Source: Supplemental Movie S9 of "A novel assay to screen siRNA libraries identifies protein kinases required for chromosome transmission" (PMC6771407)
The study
The authors built a screen in human cells using an artificial chromosome that carries a short-lived GFP, and used siRNA knockdown to look for protein kinases needed for accurate chromosome transmission. They followed up candidates in human HT1080 fibrosarcoma cells and in nontransformed retinal pigmented epithelial (RPE) cells.

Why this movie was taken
It belongs to a live-imaging set (Movies S3–S9) covering knockdown of PINK1, TRIO, IRAK1, PNCK, TAOK1 and STK38. This one is most likely the comparison movie, with cells given a nontargeting (scrambled) siRNA. It is a single greyscale panel in which nuclei are bright on a dark background, with brightness differing from cell to cell. The text available does not name the fluorescent nuclear marker or say which cell line was filmed (probably RPE). There are 408 frames; frame interval, total duration and scale are not given.

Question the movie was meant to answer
How do nuclei and chromosomes look and behave over time, including through any divisions, in cells without a targeted knockdown?

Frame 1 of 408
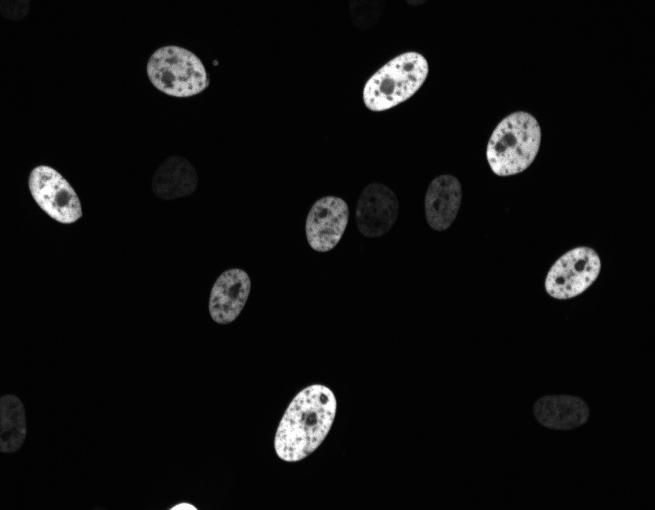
These are cultured human cells, probably nontransformed RPE cells, seen only through their nuclei; the cytoplasm and spindle are unlabelled. In a cycling cell, the genome is copied in interphase, then condenses into chromosomes that attach to spindle microtubules through their kinetochores. The spindle checkpoint delays anaphase until attachment is complete, and the sister chromatids then separate into two daughter nuclei. A chromosome that lags or is left behind can end up in a micronucleus. This movie probably shows how faithfully that happens with a nontargeting siRNA, the baseline for the kinase knockdowns.

At the start, every nucleus fully in view is in interphase: smooth, oval and well spaced, with no condensed chromosomes or anaphase pairs. The marker fills the nucleoplasm but is reduced in large irregular patches, most likely nucleoli, and in many smaller holes that may be other nuclear bodies. Intact nucleoli fit interphase, since they normally disassemble in mitosis. The wide range of brightness probably reflects uneven marker expression rather than DNA content, because nuclei of similar size differ greatly. One nucleus has a small bud at its edge and a faint dot nearby, possibly a micronucleus, so even control cells may carry an earlier segregation error. The very bright object cut off at the field's edge cannot be staged.

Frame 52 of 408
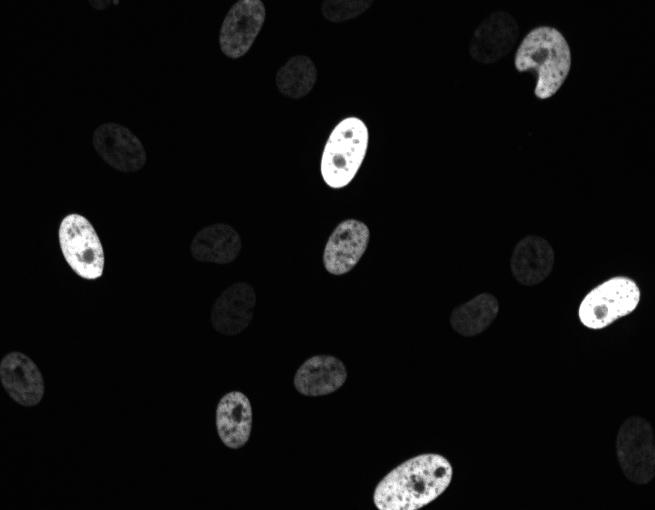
The cells are crawling through interphase: nuclei travel, turn and pass in and out of the field, but none visibly condenses its chromosomes or divides. Nuclear turning is probably driven by the unlabelled cytoskeleton; one nucleus swings to lie flat across its earlier axis, then swings back.

The clearest change is in one nucleus whose envelope is smooth apart from a slight dent by frame 9. It holds that shape for about twenty frames, then folds in within a few frames around 28–31 and deepens again near frame 50 into a hook-shaped notch. The nucleoli persist, so this is deformation, not mitosis. Folding in steps suggests a load that came on suddenly. Pressure from a centrosome with its microtubules, or from actin, is a likely cause, though neither is visible.

Another nucleus brightens while its smaller holes shrink or fade, unlike its dimmer neighbours, so the cell is probably accumulating marker; advance toward G2 is possible, but display saturation could hide the holes.

The faint dot travels with the budded nucleus at first, but falls behind from about frame 19 and stays in view alone for some fifteen frames after that nucleus has left. The bud leaves with the nucleus. The dot is therefore more likely a cell fragment or debris than a micronucleus.

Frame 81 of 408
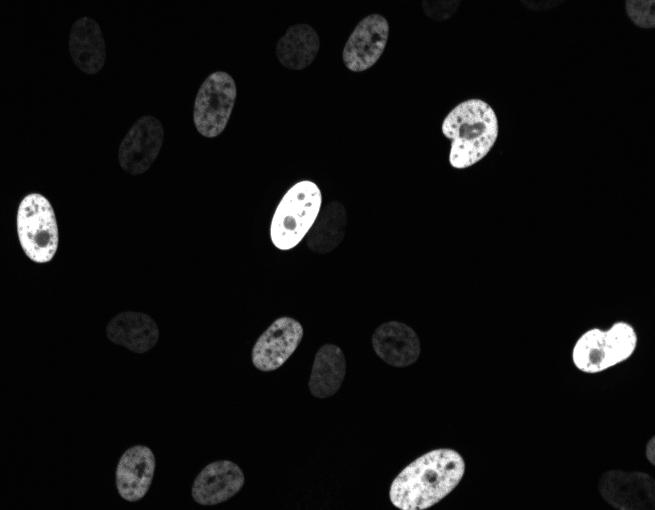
The nuclei remain in interphase but keep changing shape, and the hooked nucleus now shows that such deformation can partly reverse. Its notch briefly looks tighter and folded around frame 62, with a second cleft on the opposite side, then opens into a shallower bay as the nucleus rounds up, its nucleolar region still present. Recovery without condensation supports a passing cytoskeletal load on a flexible lamina rather than damage or mitotic entry.

A second nucleus, very bright and near the field edge, begins to indent: a small nick at frame 67 deepens into a cleft between two lobes by frame 81. Its large nucleolus persists, so this is not division. A centrosome or actin bundle pressing on the envelope is again a guess.

Meanwhile, one dim cell crawls past a neighbour until its nucleus lies against the brightest one. The two keep their very different marker levels, consistent with separate cells passing closely. No mitosis is visible, so segregation fidelity remains untested.

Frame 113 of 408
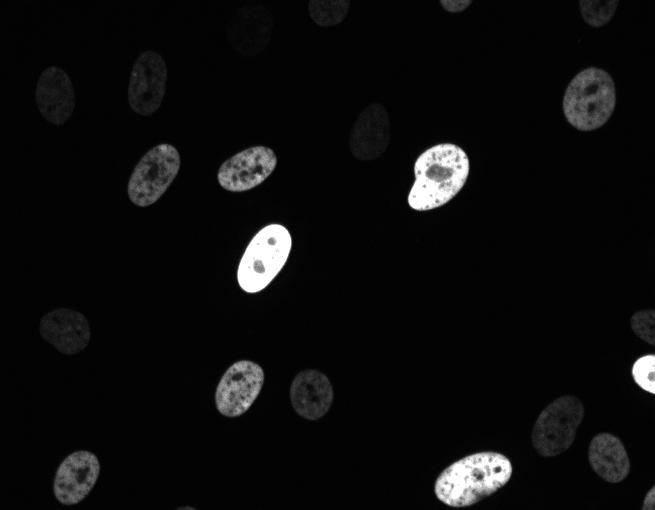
The cells continue crawling in interphase, and the hooked nucleus has now nearly recovered its shape. Its bay flattens steadily, without a sudden snap, leaving a shallow shoulder by frame 113. The nucleolus stays intact throughout, so an elastic lamina is probably restoring the contour as an external load eases. The second indented nucleus keeps its cleft as it crosses the field's edge: the cleft is still there at frame 97 and then passes out of view, so nothing can be said about its recovery. The large bright nucleus low in the field flattens along its lower margin, with a shaded patch there from about frame 106, possibly a new dent or fold.

The dim cell moves away from its bright neighbour by frame 86, with both nuclei unchanged, confirming a passing contact between separate cells. Two other cells slide past each other around frames 92–102, while another nucleus turns through roughly 50° as it travels, consistent with cytoskeletal forces acting on it. No chromosomes visibly condense or separate, so segregation still cannot be judged.

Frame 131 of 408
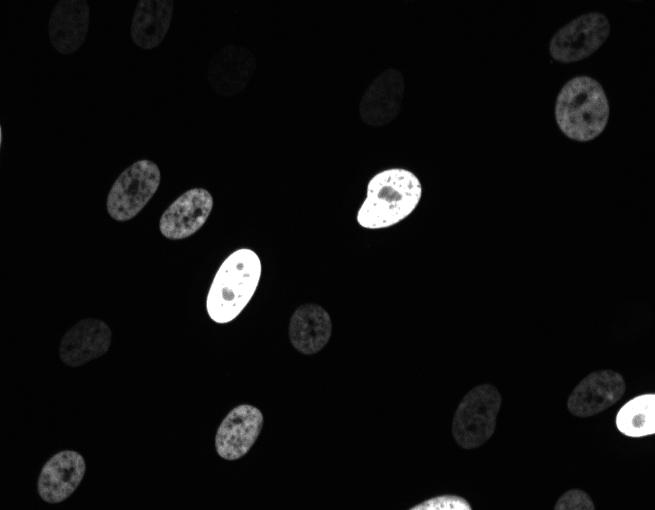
The cells are still migrating in interphase, and the hooked nucleus has stopped recovering: it crosses the field but keeps its shallow shoulder, with its large nucleolus intact. I called it nearly recovered at frame 113, but this stall suggests that some load remains or that part of the lamina or chromatin has settled into the bent shape. A very bright nucleus re-enters at the field edge, smooth where visible; if it is the one that had indented, its dent has reversed. The large bright nucleus leaves before its possible fold can be resolved.

One cell closes on a neighbour while its nucleus turns to lie nearly parallel. Contact between the cells may be guiding this, but their edges are unlabelled. The brightest nucleus lengthens slightly and shows more small holes, possibly from growth, flattening or a shift in focus. Persistent nucleoli and the lack of condensation give no sign of mitotic entry.

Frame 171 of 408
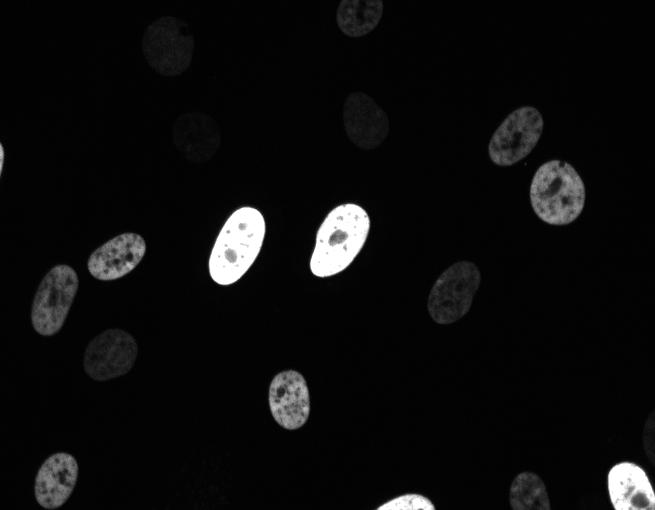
The cells remain in migrating interphase, and the hooked nucleus resumes its recovery, so the stall at frame 131 was only a pause. As its cell moves toward the brightest neighbour, the nucleus lengthens, swings nearly parallel to it and smooths its shoulder to a faint concavity, keeping its large nucleolus. Cell spreading or actin tension along the new axis could be drawing the lamina straight, though a change in viewing angle may contribute.

One dim cell migrates much faster than the others. It passes between the two brightest nuclei by frame 144, slows, slips past another dim nucleus near frame 164 and reaches the field edge with its nucleus intact. The bright nucleus that re-entered shows a smooth, uncleft oval around frames 151–158; if it is the earlier indented one, that dent also reversed.

A faint dot travels beside one of two neighbouring nuclei, possibly a micronucleus or a cell fragment. No chromosomes condense or separate, so segregation remains untested.

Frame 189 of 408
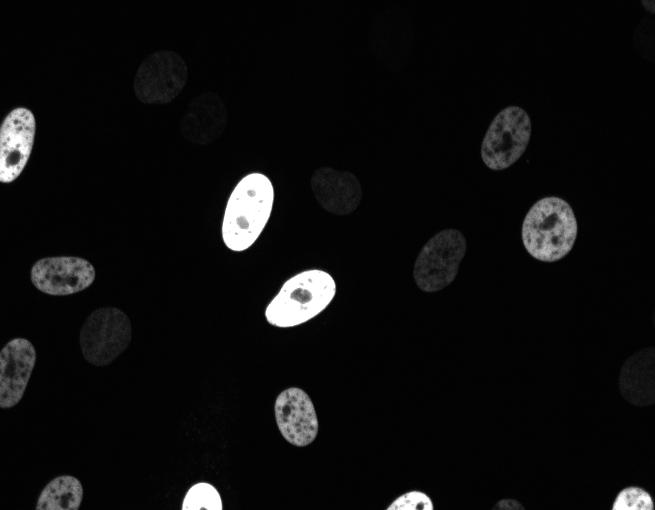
The cells are still in migrating interphase, and the hooked nucleus has all but finished recovering. Its cell veers past the brightest neighbour, quickly at first and almost stopping by frame 186, while the nucleus turns out of their brief alignment. The faint concavity on its flank does not deepen again as it turns: the outline is now about as convex as before the notch formed, apart from one flattened stretch, with the large nucleolus intact. Since the shape holds while the orientation changes, the smoothing seen at frame 171 was real and not just a matter of viewing angle. That fits a lamina that deformed elastically and lost its load; the load itself is not visible.

A dim nucleus above this pair also deforms as it travels: its oval outline becomes angular by frame 177, then gains a shallow dent along one side by frame 186, again suggesting uneven load.

The faint dot stays near one nucleus as its rounder neighbour moves away, so it more likely belongs to the first, as a micronucleus or debris. No nucleus fully in view condenses or divides, so segregation remains untested.

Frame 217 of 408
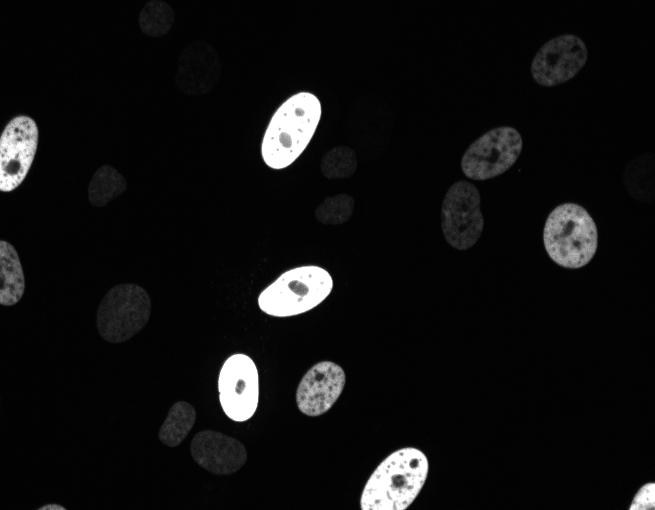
Cells now divide in view, the first direct test of segregation in this movie. A condensed, cup-shaped chromatid set swings in at the lower edge at frames 190–194 and decondenses into a small nucleus by about 199; its sister stays outside the field.

The dim cell near the top is next. Its nucleus is finely granular at frames 194–195 and packed with threads at 196, fitting prophase. By 197 its chromosomes form an open ring, which fits prometaphase after envelope breakdown. They line up as a clear metaphase plate at 199–201 and part into two parallel sets at 203, six frames after the ring appeared. The dim cell beside the brightest nucleus follows about four frames later: ragged cluster at 202, plate at 204–205, two sets at 207. Its earlier dent may have been premitotic; centrosomes are known to press into the envelope at the G2–M transition [PMC10791920].

The short plate stage suggests prompt attachment and checkpoint release. No lagging chromosome, bridge or new micronucleus is visible, but such faint cells could hide one. The marker stays on condensed chromosomes, so it is probably chromatin-bound, such as a tagged histone.

The first pair of daughters moves far apart, while the second stays close.

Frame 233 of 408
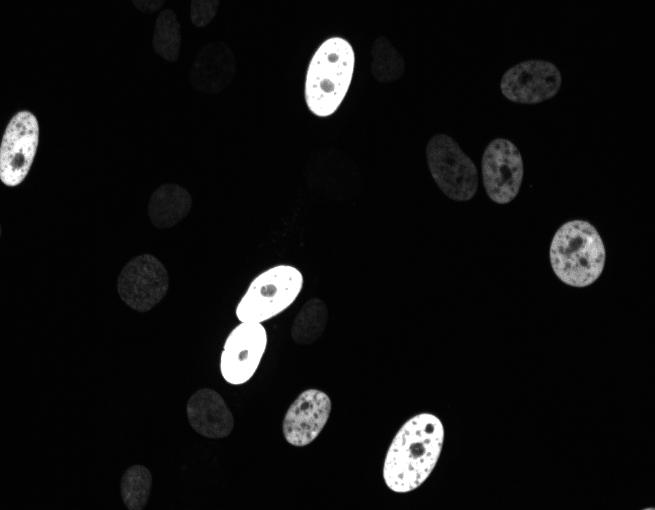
The second pair of daughter cells now enters early G1 and parts company, so their closeness at frame 217 was only temporary. One travels up past the brightest nucleus while its sister moves the opposite way, reaching the flank of another very bright nucleus by frame 228. Both nuclei enlarge and become smoother ovals, as expected when chromatin decondenses and rebuilt envelopes import protein. No bridge or micronucleus appears between them as they separate, supporting a clean division, although a small error could be lost in such faint signal.

Two interphase cells also pass closely: their nuclei overlap around frames 220–225, then separate by frame 230 as the brighter one turns. One cell probably crawls partly over the other. The dimmer nucleus's dent becomes shallower afterward, suggesting reduced load or a changed viewing angle.

Elsewhere, two very bright nuclei meet end to end by frame 233, but both keep their nucleoli; this is contact, not division. No new mitosis is visible.

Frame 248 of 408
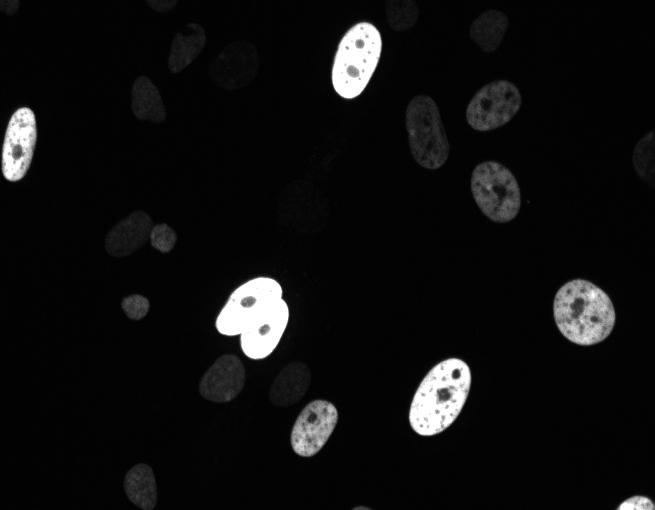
A third cell divides, giving the clearest view yet of chromosome alignment. Its nucleus changes outline around frames 232–235, turns granular by 235–236 and is packed with condensed threads at 237, fitting prophase. At frame 238 the outline breaks into a ragged cluster, which fits prometaphase as microtubules capture kinetochores, and by 239 single chromosome arms loop outward. The chromosomes gather into a tighter band by 241, with one arm still projecting from it at 242. The wider, ring-like group at frame 243 is probably the onset of anaphase seen a little obliquely, because the first two dividing cells also broadened in this way one frame before splitting. At 244 the sister chromatids form two well-separated sets, six frames after the nucleus broke up, and by frame 248 they are two small, compact daughter nuclei, one against an interphase neighbour.

The abrupt split soon after alignment fits normal checkpoint release and separase cleaving cohesin, though neither is labelled. Short arms trail from both sets at 244, but no laggard, bridge or micronucleus is visible, so a third division appears clean.

The two brightest touching nuclei slide from end to end to side by side, apparently overlapping, as their cells crawl past or over each other; both keep their nucleoli.

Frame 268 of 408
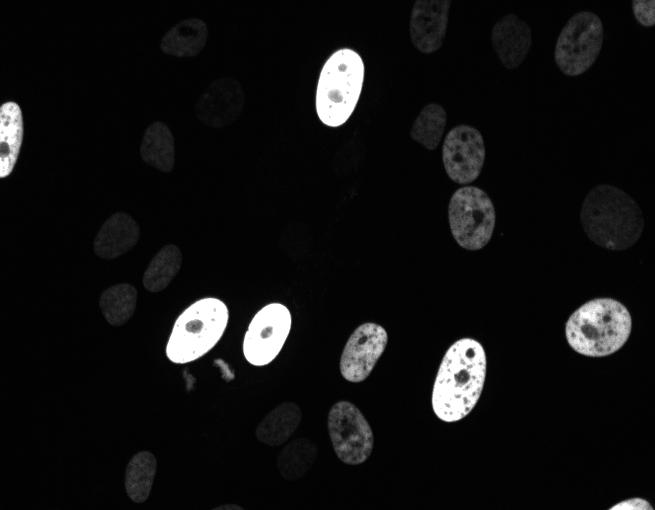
Two more cells divide. The faintest, in the open area below the brightest upper nucleus, is already condensed into a ring of chromosomes at frame 250 and a horseshoe at 251, fitting prometaphase. Its chromosomes form a plate at 252–254, which thickens at 255 and splits into two sets at 256. They become small nuclei that drift apart, too faint to exclude an error.

The dim cell below the touching bright pair follows. Its nucleus is dented at frame 255, and its chromatin forms coarse condensed clumps at frame 261, fitting late prophase. The outline breaks up at 262, the chromosomes make a ragged, plate-like band at 264–267, and two sets stand apart at 268. Both cells take about six frames from break-up to split, like the earlier divisions, so attachment and checkpoint release were again prompt. No laggard or bridge is visible; one set looks dimmer, probably from tilt or focus, though unequal segregation is not excluded.

The third division's daughters meet around frame 255, then separate, enlarging into smooth ovals without a visible micronucleus, as expected in early G1. The bright pair also separates, nucleoli intact, confirming that they were two interphase cells in passing contact.

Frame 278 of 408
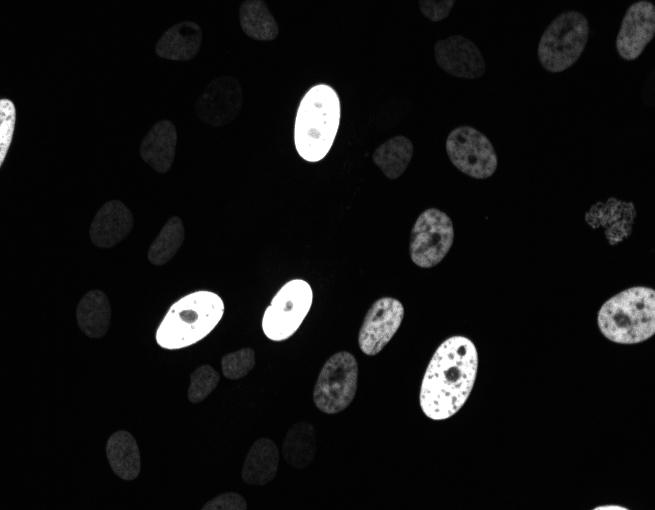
A sixth cell, the one with the unusually large dim nucleus near the right edge, enters mitosis. Its outline dents and flattens between frames 271 and 275, turns rounder and grainy at 276, and by 278 is a knotted cluster of condensed chromosomes with a deep notch. This fits late prophase giving way to prometaphase: condensin-driven compaction and probable envelope breakdown, with early spindle forces perhaps shaping the notch. The nucleus's size could reflect G2 DNA content, spreading or extra chromosome sets, so its division deserves watching.

The fifth division finishes with two small nuclei of similar size and brightness, making tilt or focus the likelier cause of the earlier dimmer set. Both daughters round up as chromatin decondenses, with no visible bridge or micronucleus.

A brighter neighbour narrows and shows streaks around frames 273–276, but keeps its nucleolus, suggesting lamina wrinkling under load rather than mitosis. The right-hand nucleus of the formerly touching bright pair has a small edge nick, also with its nucleolus intact.

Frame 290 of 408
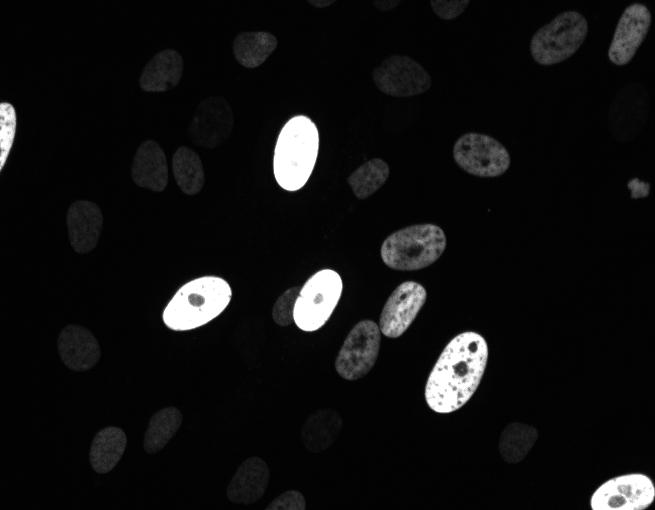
The sixth cell takes longer than the others to split, and its last chromosomes align late. At frames 279–280 its chromosomes form an open horseshoe with distinct arms projecting outward, typical of prometaphase around a forming spindle. At 281 two small pieces of chromatin lie apart from the main band; by 282 they have joined a ragged, tilted plate, probably as the last kinetochores are captured and pulled in. The plate then drifts to the field edge, still cut off there with an arm projecting at 286, broadens at 287, and has split by 288. That is ten frames after nuclear break-up, against five or six in the earlier divisions. A spindle checkpoint that delays anaphase for even one unattached chromosome [PMC7292645] would explain the wait, and this large nucleus may carry more chromosomes; neither is labelled. One compact daughter set is in view at 288–290. Its sister shows only as a sliver at the edge at 288, so equal segregation cannot be judged.

The fifth division's daughters now part. One crawls downward, while the other moves up and tucks partly behind a very bright interphase nucleus by 288. That nucleus's edge nick predates the contact.

The brightest upper nucleus's nucleolar patches nearly vanish at 290. Nucleolar disassembly before mitosis is possible, but display saturation could also hide them.

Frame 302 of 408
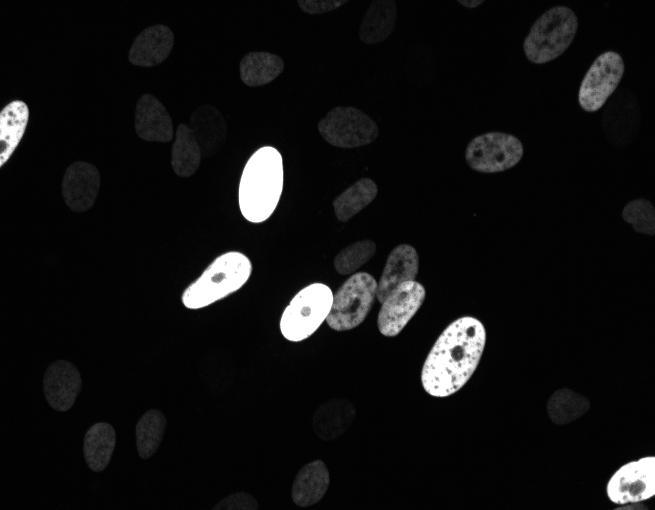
The sixth cell's visible daughter enters early G1: its small, ragged chromatin mass rounds up by frame 292, then becomes a larger, dimmer, smoother nucleus by 302 as chromatin decondenses and spreads. A dimmer lobe on one side at 292–294 shrinks to a small corner by 298, with no separate micronucleus. Its sister stays outside the field, so segregation remains unjudged.

The brightest upper nucleus has not entered mitosis, so its lost nucleolar contrast at 290 was more likely display saturation. It gains a side notch around frames 294–297 that nearly flattens by 300, without condensing, whereas earlier dividing cells condensed within a few frames.

The other cells crowd and pass in interphase. The fifth division's upper daughter slips out from behind the bright nucleus by 298. Nearby, a dim nucleus moves up past a brighter one, overlapping it, as a third turns and slots in beside them; one cell probably crawls over another. The left-hand very bright nucleus tapers into a club shape with its nucleolus intact, probably squeezed or stretched by actin during migration. No new mitosis is visible.

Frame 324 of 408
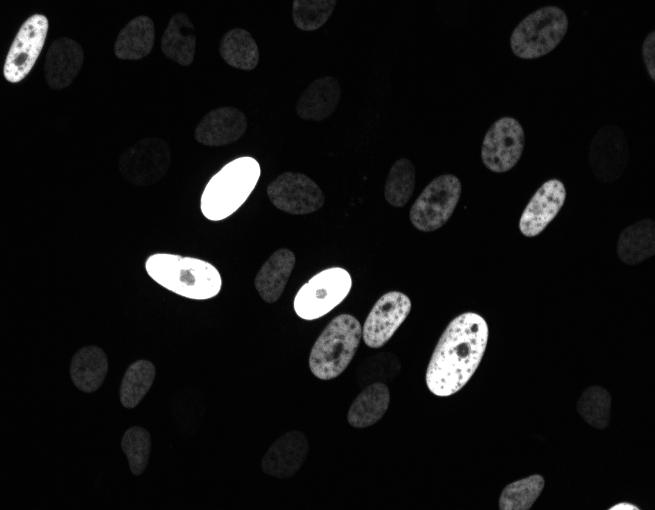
The cells spend this interval migrating in interphase, and the left-hand very bright nucleus loses the club shape I put down to squeezing or stretching. As it swings through roughly 50°, its narrow end fills out, while a notch opens on its upper flank around frames 309–313, close to the nucleolus, and shrinks to a small slit by 324. The nucleolus stays intact, so this is probably a changing local load or fold in the lamina, not mitosis. Its very bright partner keeps a small edge nick even after its medium-bright neighbour slides away, so that contact is probably not what maintains it.

The overlapping nuclei separate by frame 306, confirming that distinct cells were passing; one then travels upward alongside a dimmer cell. A faint overlapping pair farther up also parts by 313. Near the top, a dim nucleus acquires a dark pocket as it moves up, first at its edge at frame 318 and then inside its outline. The pocket keeps its place while the nucleus slides beneath it, and an earlier nucleus showed the same dark mark at that spot, so it is a fixed shadow rather than an envelope invagination. No chromosomes condense or separate, so this interval adds no further segregation test.

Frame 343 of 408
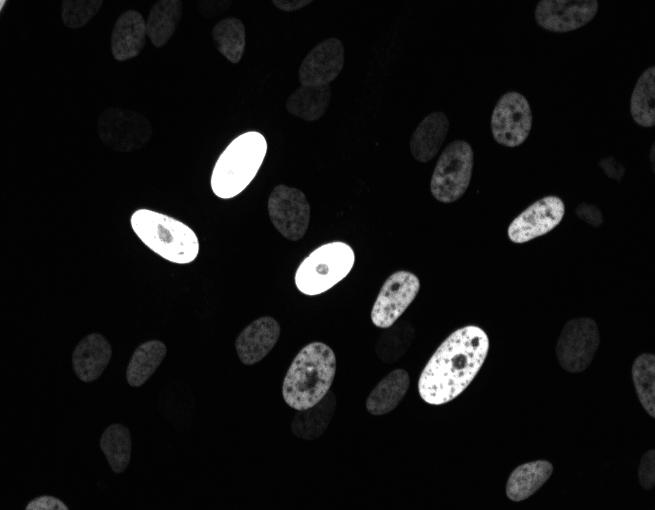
A seventh cell divides, the very faint one near the right side. Its nucleus is still a smooth oval at frame 333 and faintly granular at 335, then breaks up into a ragged cluster of condensed chromosomes at 336–337. The chromosomes line up as a tilted metaphase plate at 338–339, broaden at 340 as the chromatids probably begin to part, and stand as two well-separated sets at 341, five frames after break-up. By 343 both sets are already swelling into small daughter nuclei. That fits rapid spindle capture, then prompt checkpoint release and anaphase, without the wait seen in the sixth cell. The sets look similar in size, with no detached laggard or bridge. One has a short point toward its sister at 342, perhaps a trailing arm, and the signal is too weak to exclude a small error.

Elsewhere, cells migrate in interphase. A dim nucleus above the brightest one stretches and bends around frame 333 as it moves away, then overlaps a fainter neighbour by 337 and passes above it, probably drawn along as its cell crawls over or under the other. The upper dim nucleus moves clear of the fixed dark mark and its outline is whole again. The left-hand very bright nucleus loses its flank slit too, nucleolus intact, consistent with relaxing local load.

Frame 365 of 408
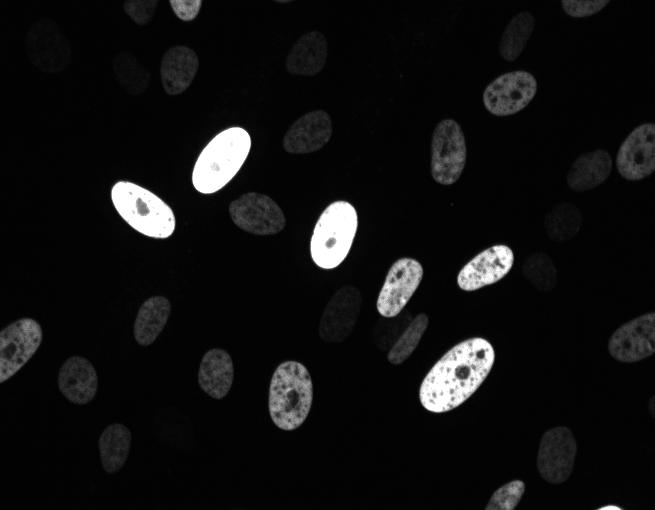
The seventh division's daughters enter early G1. Already small rounded nuclei by about frame 345, they roughly double in area between 343 and 357 and become smoother and fainter by 365, as expected when chromatin decondenses and rebuilt nuclei import protein. They remain neighbours and similar in size, with no visible bridge or micronucleus, so this division looks clean within the limits of their faint signal.

The other cells migrate in interphase. A dim cell high in the right half of the field passes under or over a brighter neighbour around frames 350–354 and emerges above it by 361; the brighter nucleus turns strongly, perhaps from contact forces. The overlapping upper pair also appears to exchange places by 358. A small nucleus beside the large bright one narrows into a thin spindle by 361–365, probably squeezed or turned on edge as its cell crawls through. The brightest upper nucleus regains a visible nucleolus from frame 350 without dividing, further supporting display saturation. No new mitosis is visible.

